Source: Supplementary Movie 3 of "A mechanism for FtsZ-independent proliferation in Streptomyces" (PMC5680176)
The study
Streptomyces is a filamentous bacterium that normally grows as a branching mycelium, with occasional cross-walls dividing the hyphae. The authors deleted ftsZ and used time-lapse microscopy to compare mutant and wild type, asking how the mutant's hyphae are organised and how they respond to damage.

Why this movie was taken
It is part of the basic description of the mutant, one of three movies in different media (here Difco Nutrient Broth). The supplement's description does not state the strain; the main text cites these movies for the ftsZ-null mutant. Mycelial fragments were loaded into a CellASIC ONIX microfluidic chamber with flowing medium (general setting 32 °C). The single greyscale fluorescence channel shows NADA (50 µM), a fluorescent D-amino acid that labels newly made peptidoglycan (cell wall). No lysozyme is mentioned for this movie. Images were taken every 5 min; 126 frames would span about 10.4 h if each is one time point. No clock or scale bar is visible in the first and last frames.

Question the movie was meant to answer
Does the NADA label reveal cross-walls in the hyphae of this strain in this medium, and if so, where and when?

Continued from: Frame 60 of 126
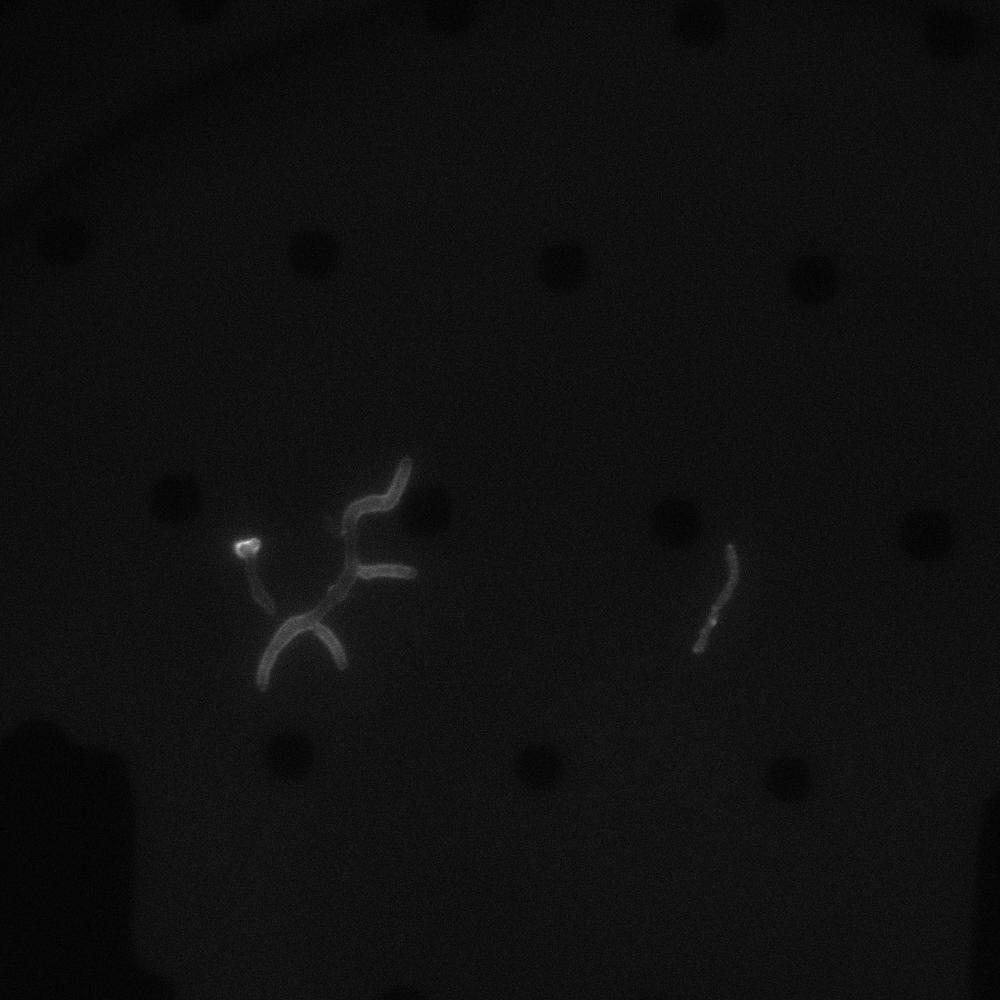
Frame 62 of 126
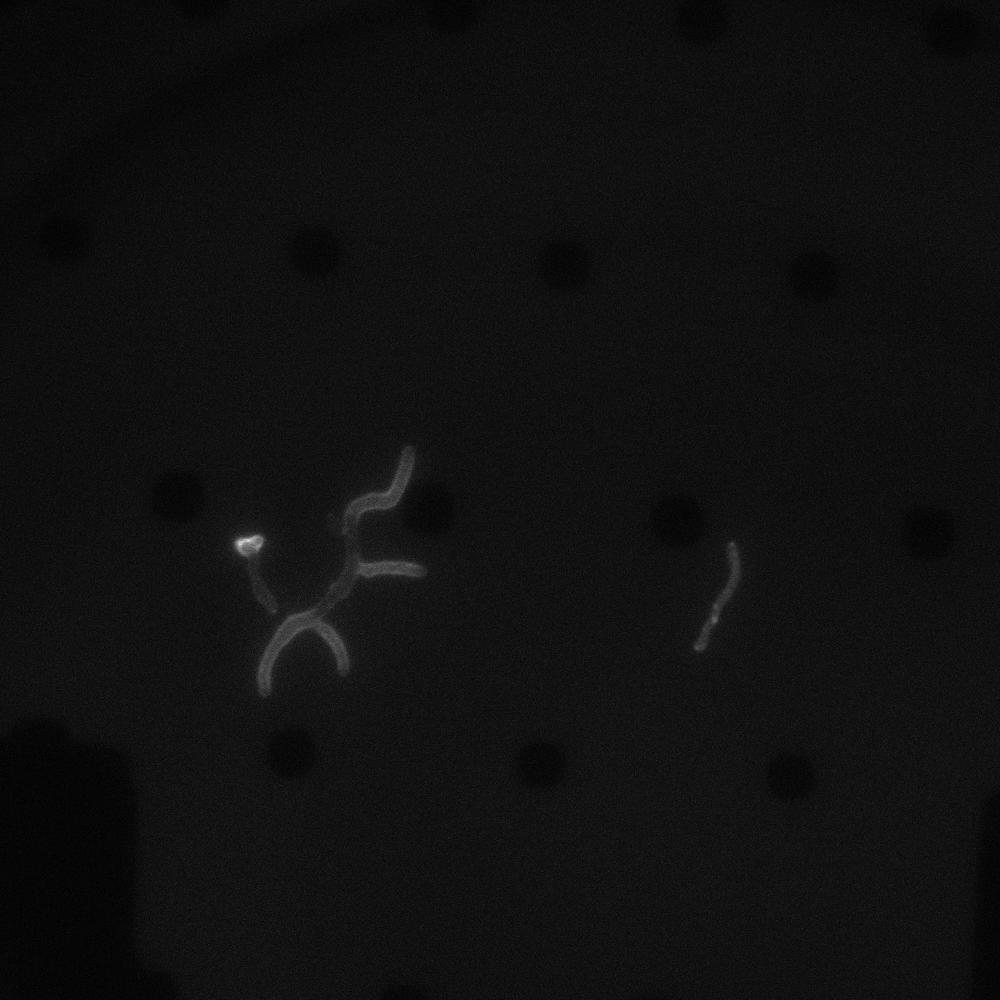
All four tips of the branching mycelium keep growing at similar rates, so the old poles and the newer branches now sustain wall synthesis together. Relative to the pillars, each advances by somewhat less than one hyphal width over a nominal 10 min, with no sign that one tip starves another.

Midway, the medium dims by about a quarter and then recovers, probably another brief dip in free NADA supply. It separates two kinds of label. The mycelium loses almost none of its signal above the medium, so nearly all of it is built into peptidoglycan. The distant fragment loses about a fifth of its signal and regains it with the dye, so part of its label exchanges freely with the fluid, which supports the idea that its membrane has failed. No dark band marks wall made by the mycelium during the dip, perhaps because it was short and incomplete.

The shorter neighbour's lobed bulb remains intensely labelled, but its stalk does not lengthen. No line crosses the new hyphae, so they have extended without visible cross-walls.

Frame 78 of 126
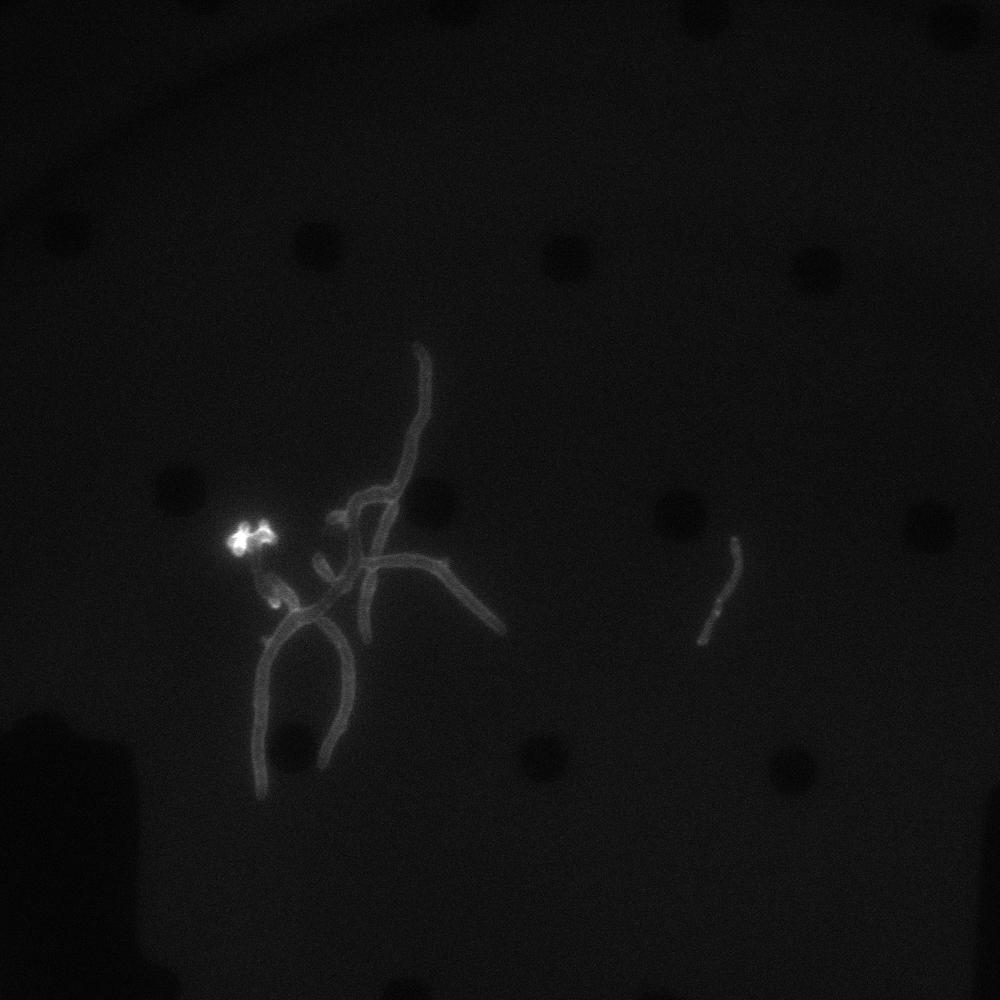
The mycelium now grows mainly by multiplying its tips. Over a nominal 80 min its four established tips each advance by roughly seven hyphal widths, close to their earlier pace, while new branches appear in turn: first near the base of the bend branch, then where the upper hypha turned at the pillar, then from the old hypha and the lower arch, with small buds late on. New DivIVA clusters have probably formed along the side walls, some perhaps left behind by advancing tips, as known in other Streptomyces work. Old wall can therefore still host new poles.

The shorter neighbour's bulb becomes a brighter, many-lobed cluster, suggesting intense wall synthesis dispersed among several weak or competing poles. Its opposite end brightens before a branch from the arch reaches it, so a second synthesis site may be forming there. The distant fragment stays inactive.

Some branches now overlap, making their crossings and bases misleading places to look for septa. Away from these, no labelled line crosses the hyphae, so extensive branching proceeds without visible cross-walls.

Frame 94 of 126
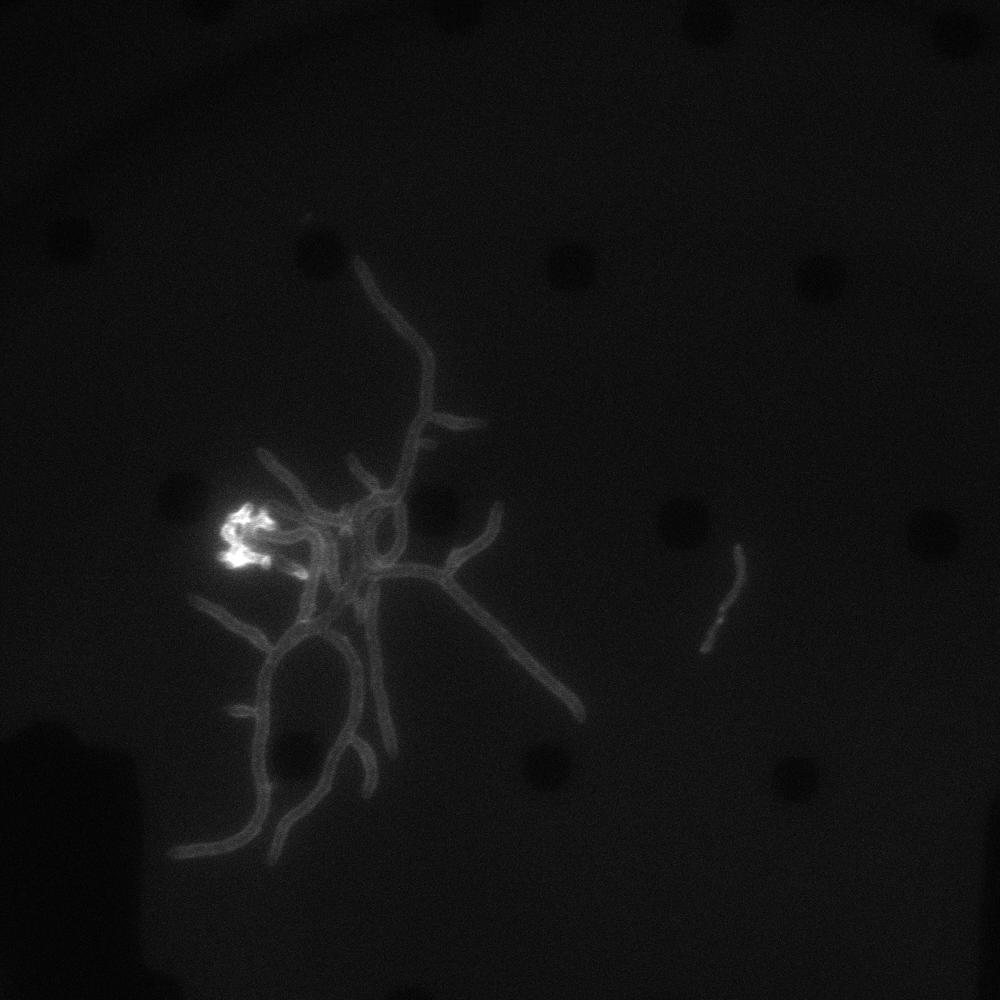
The mycelium is adding wall faster overall because it keeps gaining tips, not because single tips speed up. Over a nominal 80 min its established tips each advance about seven to eight hyphal widths, close to the earlier pace. The small buds seen before become side branches and new ones emerge well behind the tips, leaving more than a dozen growing ends. This fits new DivIVA-based poles forming repeatedly along side walls while the parent tips continue.

The shorter neighbour still adds wall without forming a stable tip: its cluster spreads into a curved, stubby-lobed mass, still the most intensely NADA-labelled structure. Its stalk swings round as a branch from the arch grows past, probably pushed by contact, and the far end stays bright without clearly lengthening. The distant fragment remains inactive.

A short bright line spans the arch branch's base throughout, about 1.4 times as bright as that branch's side walls and visible before other hyphae crowd the site. It stays where the base was already heavily labelled as the bud emerged and does not strengthen with time. Strongly labelled parent or collar wall at the branch site could produce it, but a basal cross-wall cannot be excluded. Comparable open branch bases lack such a line, and along the open stretches of the new hyphae no cross-wall is evident.

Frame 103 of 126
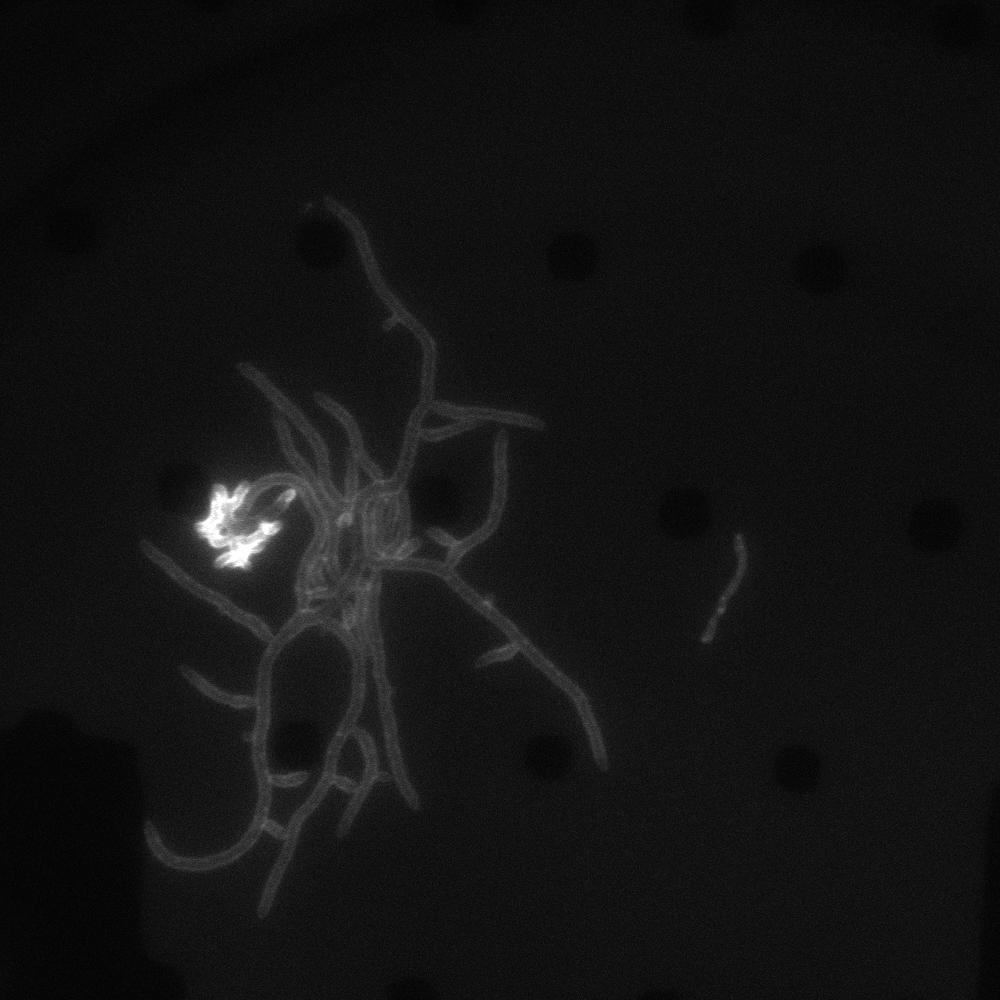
The mycelium keeps gaining tips while each tip extends at about its earlier pace, roughly four to five hyphal widths over a nominal 45 min. New buds appear behind the tips along the long right-hand hypha, the upper hypha and both lower hyphae, and several quickly become side branches, so young side walls remain good places to start new poles.

Growth now meets obstacles. The lower-left tip reaches the chamber barrier and turns along it while the hypha behind bows outward, as expected if a turgor-driven tip keeps pushing. The inner branch reaching the shorter neighbour's cluster also arches as that cell is displaced and its stalk swings upward, probably pushed by contact. The cluster spreads stubby, heavily labelled lobes, still without a sustained tip. The distant fragment remains inactive.

The line at the arch branch's base persists without becoming clearer, amid more overlapping walls. Short branches between neighbouring lower hyphae could mimic septa, but the open hyphae still show no clear cross-wall.

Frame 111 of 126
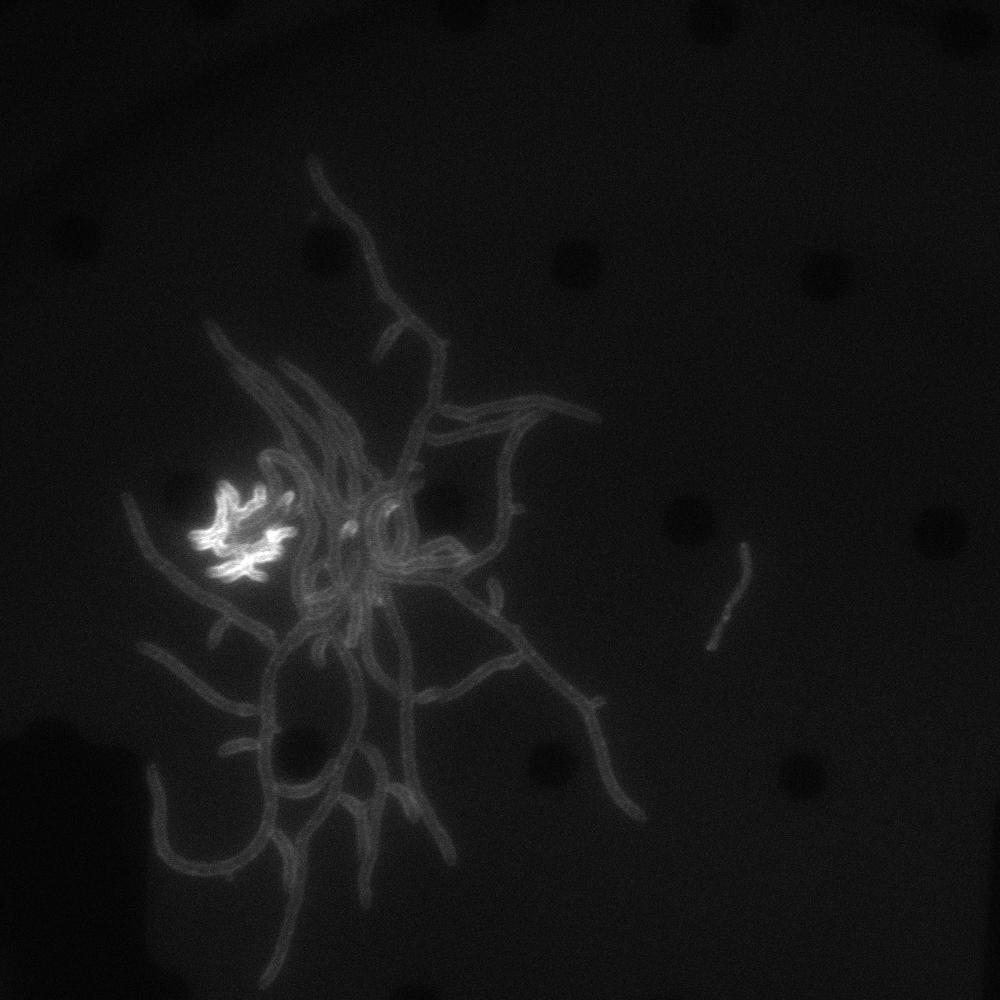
The shorter neighbour may at last be sorting its scattered wall synthesis into separate poles. Over a nominal 40 min several blunt lobes lengthen into short, finger-like projections with paired NADA-labelled edges, so my earlier picture of diffuse swelling without tips needs softening. They gain only about a lobe's width, whereas the mycelium's leading tips advance about four hyphal widths, as before; many poles close together probably compete for wall precursors.

The inner branch caught against this cluster folds from an arch into a tight hairpin, probably because its end is blocked while it continues to lengthen and buckles. At the barrier, the lower-left tip now grows along the edge. Buds become side branches on many hyphae, and several meet neighbours: short branches between lower hyphae bend on contact, confirming they are branches rather than septa. A longer branch meets a bud on another hypha, but contact does not show fusion.

The distant fragment stays inactive. The open hyphae show no clear cross-wall, and crowding still hides the centre.

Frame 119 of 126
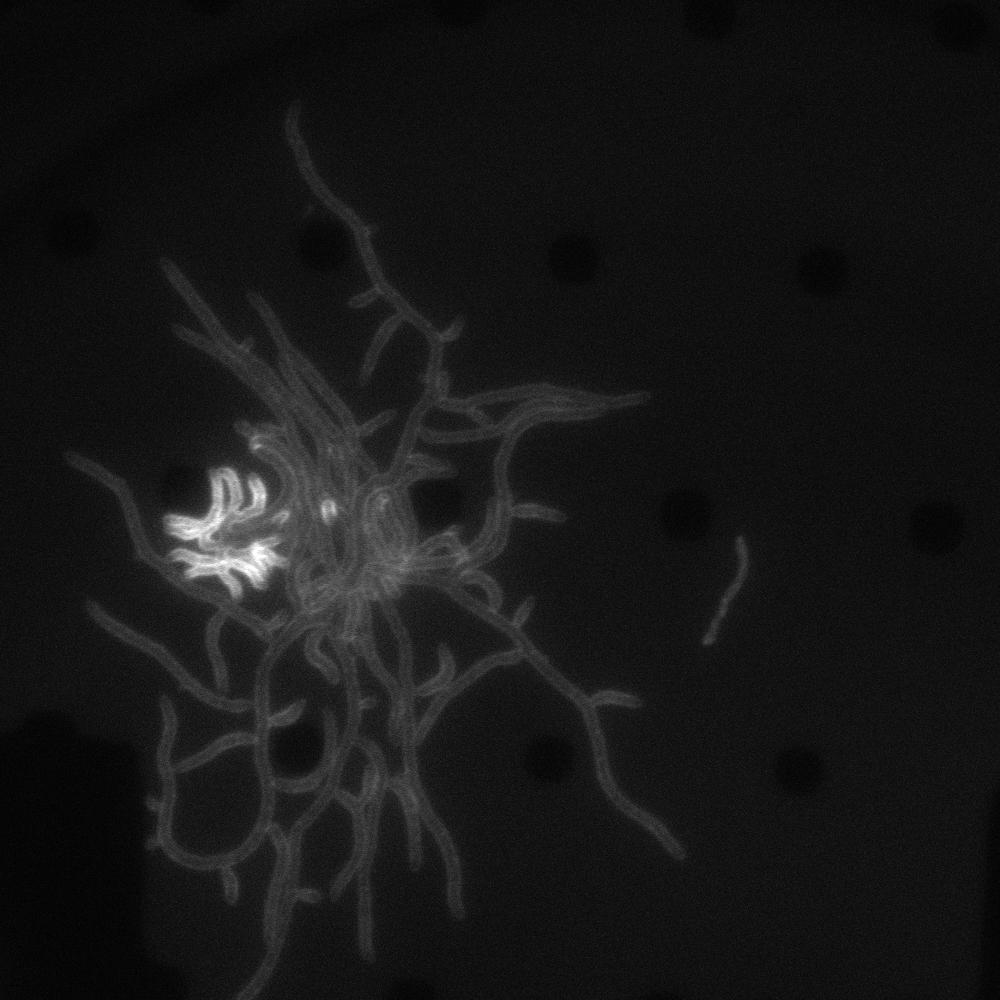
The shorter neighbour's cluster is now building several short hyphae at once, which supports the view that its diffuse synthesis is sorting into separate poles. Over a nominal 40 min its blunt lobes lengthen into curved fingers with paired NADA-labelled edges, splaying into upper and lower groups. They gain roughly one to two finger widths, while the mycelium's leading tips advance about four hyphal widths, so the crowded poles still seem to share limited wall precursors or machinery.

In the mycelium, buds continue to become side branches. The lower-left tip keeps following the barrier, while a branch from its own parent hypha extends until it meets it. This makes a rung-like bridge, but its gradual arrival marks it as a branch rather than a septum, and contact does not show fusion.

A bright spot among the central hyphae opens into a small loop with paired edges, perhaps a bud seen partly end-on. The distant fragment stays inactive, and the open hyphae still show no clear cross-wall.

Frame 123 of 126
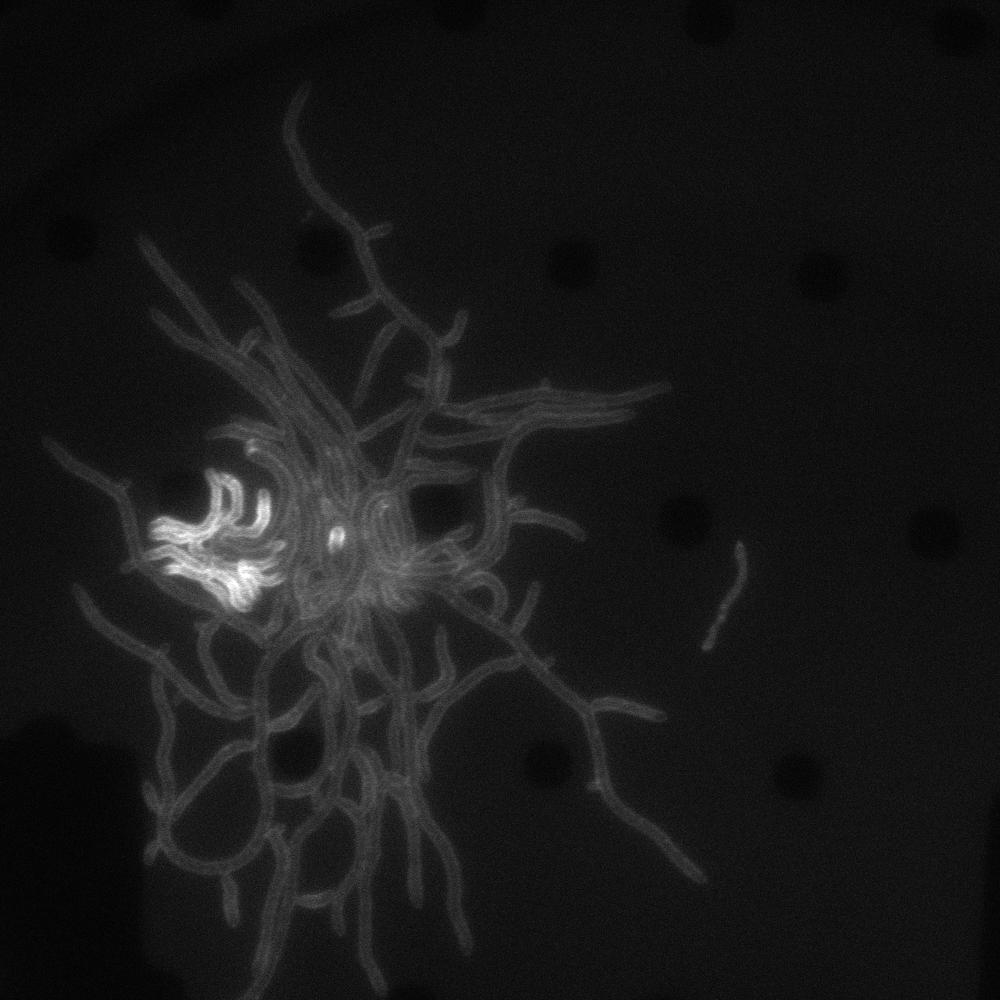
The growing mycelium is now pressing on itself, because every hypha keeps lengthening while the crowded centre has little free space. The leading tips advance about two hyphal widths over a nominal 20 min, their usual pace. A gap between the central hyphae closes within a single 5-min interval as the bright loop there shifts by about one and a half hyphal widths relative to the pillars, then stays put. Such a jump is too fast for wall growth; it is probably compressed hyphae slipping past one another. The loop had crept slowly the opposite way beforehand, as expected if strain built up and was then released.

The loop moves as a compact piece and carries much more NADA than its neighbours, and it goes on brightening after the slip, so wall is probably still being added at a pole with no room to extend. Its position traces back to a small bud beside the upper hypha, well away from the shorter neighbour's cluster and stalk, so a mycelial bud remains the likeliest origin despite the strong label.

The shorter neighbour's fingers lengthen slightly; those in the lower group crowd together, and some reach an adjacent hypha. Outer hyphae form new buds, so branching continues. The loop's bright edges are not a septum, the open hyphae show no clear cross-wall, and the distant fragment remains inactive.

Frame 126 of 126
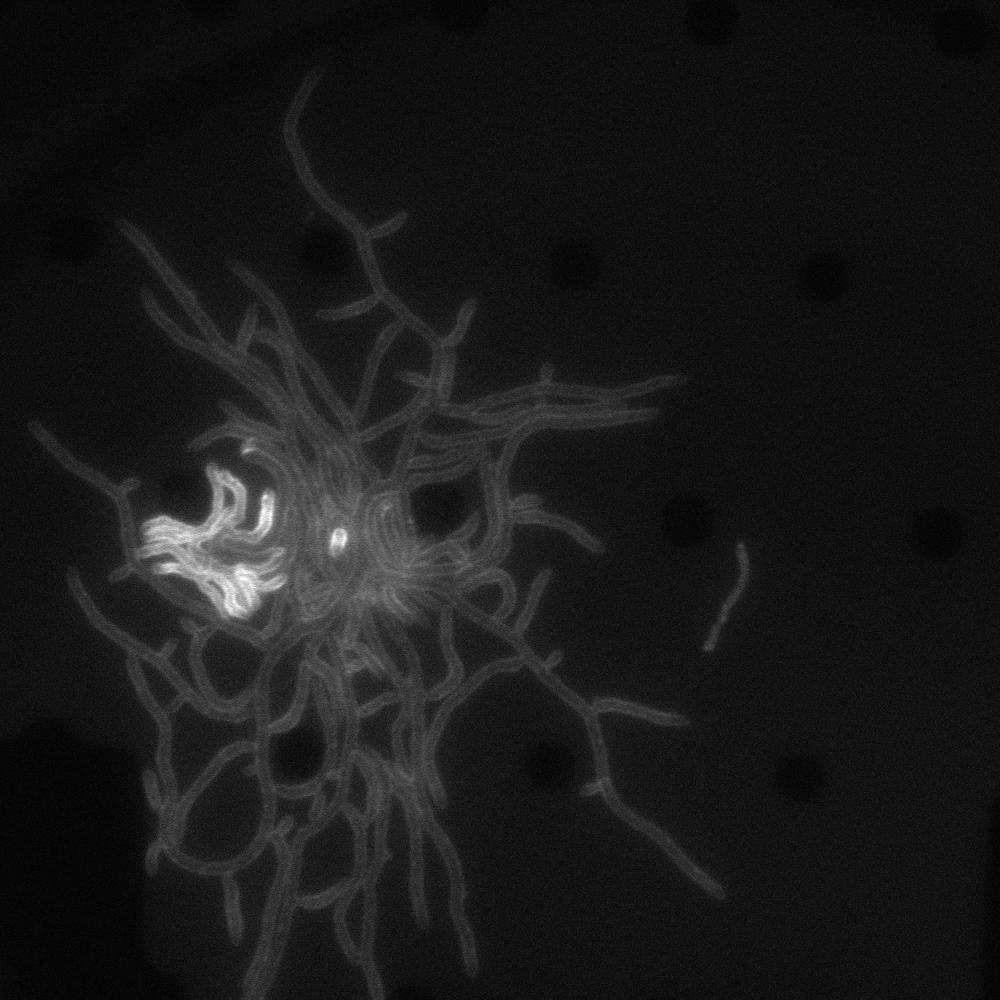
The mycelium ends the movie still expanding: its leading tips advance about one and a half hyphal widths over a nominal 15 min, their usual pace, and buds on the left-hand hyphae lengthen into side branches. Polar growth and branching have therefore continued for hours without any need for visible division, as expected if DivIVA-based poles work independently of FtsZ.

The shorter neighbour's left-hand fingers lengthen slightly, so its crowded poles remain active, while the bright central loop keeps its place, which fits one abrupt slip rather than steady movement. A short, strongly labelled line marks the hypha curving round this cluster. It lies at the fold of the hairpin made earlier by the blocked branch, so sharply bent and doubled wall explains it better than a septum. The distant fragment never lengthened after its sudden filling, as expected of a dead hypha.

For the movie's question, the open hyphae show side walls but no clear cross-wall, consistent with an ftsZ-null strain. The crowded centre cannot be judged, and rare or weakly labelled walls could be missed.

